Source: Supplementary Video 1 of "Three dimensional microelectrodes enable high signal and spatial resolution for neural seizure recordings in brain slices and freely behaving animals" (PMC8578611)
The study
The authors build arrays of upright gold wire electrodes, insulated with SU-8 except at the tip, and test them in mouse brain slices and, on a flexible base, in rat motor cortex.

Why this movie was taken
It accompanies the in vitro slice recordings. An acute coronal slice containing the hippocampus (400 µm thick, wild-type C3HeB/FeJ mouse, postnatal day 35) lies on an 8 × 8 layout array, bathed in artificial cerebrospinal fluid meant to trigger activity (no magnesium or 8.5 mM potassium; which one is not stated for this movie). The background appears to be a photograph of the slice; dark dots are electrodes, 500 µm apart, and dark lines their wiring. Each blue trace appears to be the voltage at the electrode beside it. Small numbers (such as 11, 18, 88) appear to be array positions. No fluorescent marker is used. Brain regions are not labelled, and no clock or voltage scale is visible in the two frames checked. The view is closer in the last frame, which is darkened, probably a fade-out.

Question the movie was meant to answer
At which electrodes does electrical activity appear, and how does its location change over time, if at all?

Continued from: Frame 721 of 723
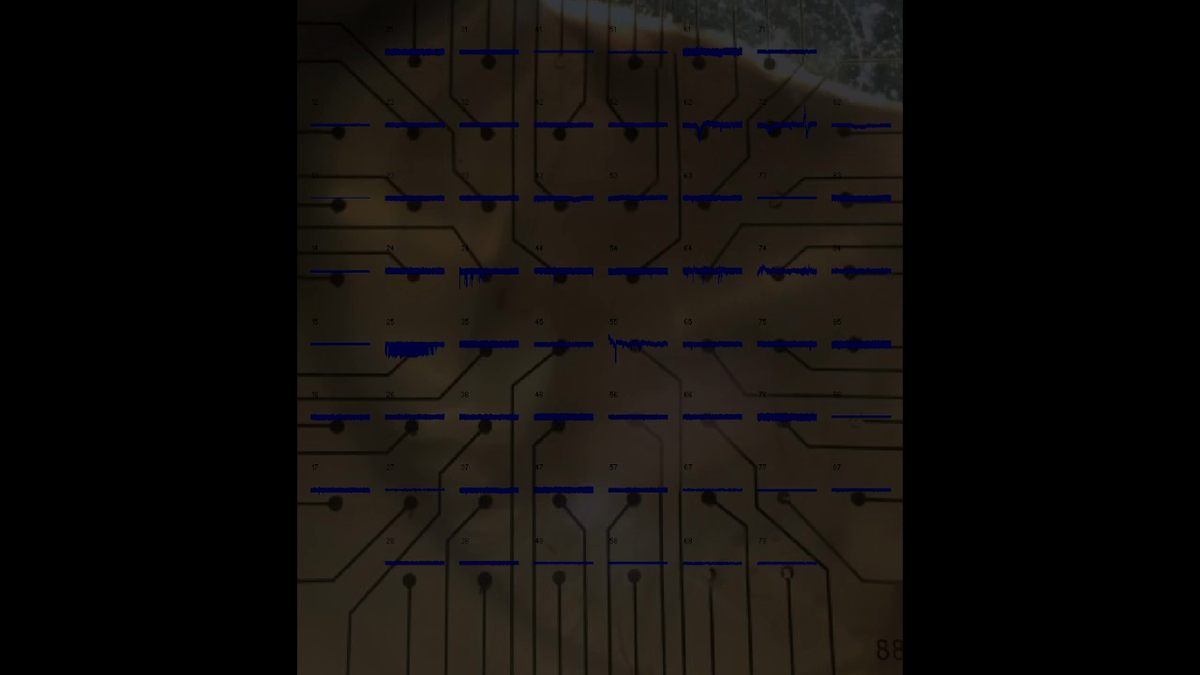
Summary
Neurons in this hippocampus-containing slice stay alive in fluid that raises excitability, and electrodes sense the summed currents of nearby cells. In such networks, recurrent excitation can produce bursts, which inhibition, potassium currents or synaptic depression end. No clock is shown, so times are frame numbers. At frame 1, cells near 65 have burst with 64, 75 and 55, and those near 34 fire densely. By frame 91, a second discharge at 65 is followed by 55 and 64, then 53, 54 and 74, then 44 and 63, broadly outward. By frame 181, 64, 53, 83 and 55 have fired nearly together, without 65, and 25 has begun a long run as 34 pauses. By frame 271, 55 dips again, then 72 and 62. Firing at 34 shrinks and has stopped by frame 361. By frame 395, 72 discharges alone and the run at 25 shrinks. After a fade, frames 407 to 721 probably replay roughly the second half of this, closer up and at about half speed, ending at almost the same point. Probably small groups with short-range links fire and tire; no slice-wide wave appears.

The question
The movie answers partly. Clear activity appears at 25, 34, 55, 62, 65, 72, 74 and 83, with weaker deflections at 44, 53, 54, 63, 64 and 75. Its location does change: 65 and its neighbours (frame 1), outward from 65 to 63 and 44 (frame 91), 64, 53, 83 and 55 together (frame 181), 72 then 62 (frame 271), then 72 alone (frame 395). The stretch after 65 looks like local spread over about 1 mm; the later events do not continue it as one wave. What remains unclear is whether sites are linked by synapses or shared input, which regions they occupy, absolute timing and voltage, and whether quiet electrodes mean quiet tissue. The replay is not independent confirmation.

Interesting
1. After the second discharge at 65, neighbours respond later the farther away they lie, roughly, over about a quarter to a third of a window (frame 91). This may be slow synaptic spread. Moderate to low confidence, from one sequence with several small dips, and 53 is early for its distance. Test: record many events, check that lag grows with distance, and block glutamate receptors.

2. The run at 25 begins as 34 pauses, holds nearly constant depth, then shrinks and spaces out (frames 181, 395, 617, 707). It may be repetitive firing by one or a few cells that tire, perhaps in competition with 34. Moderately sure it is physiological; a channel fault remains possible. Test: inspect raw spike shapes, then block sodium channels with tetrodotoxin and inhibition with a GABA-A antagonist.

3. Cells near 72 first give a slow dip followed by 62, but later a narrow up-then-down discharge without 62 (frames 271, 395). Different cells or a different current source may be involved, with unreliable coupling. Low confidence, from one event of each kind. Test: record many events and map current sources with denser electrodes.

4. Clear events avoid the rows ending in 6, 7 and 8, and the first row and column (frame 435). That tissue may be less excitable or less healthy, but some of these positions, such as 68, 78 and 86, seem to lack a normal tip. Low confidence in a tissue cause. Test: measure impedance, stimulate locally, rotate the slice on the array, and stain it afterwards to match electrodes to cell layers.

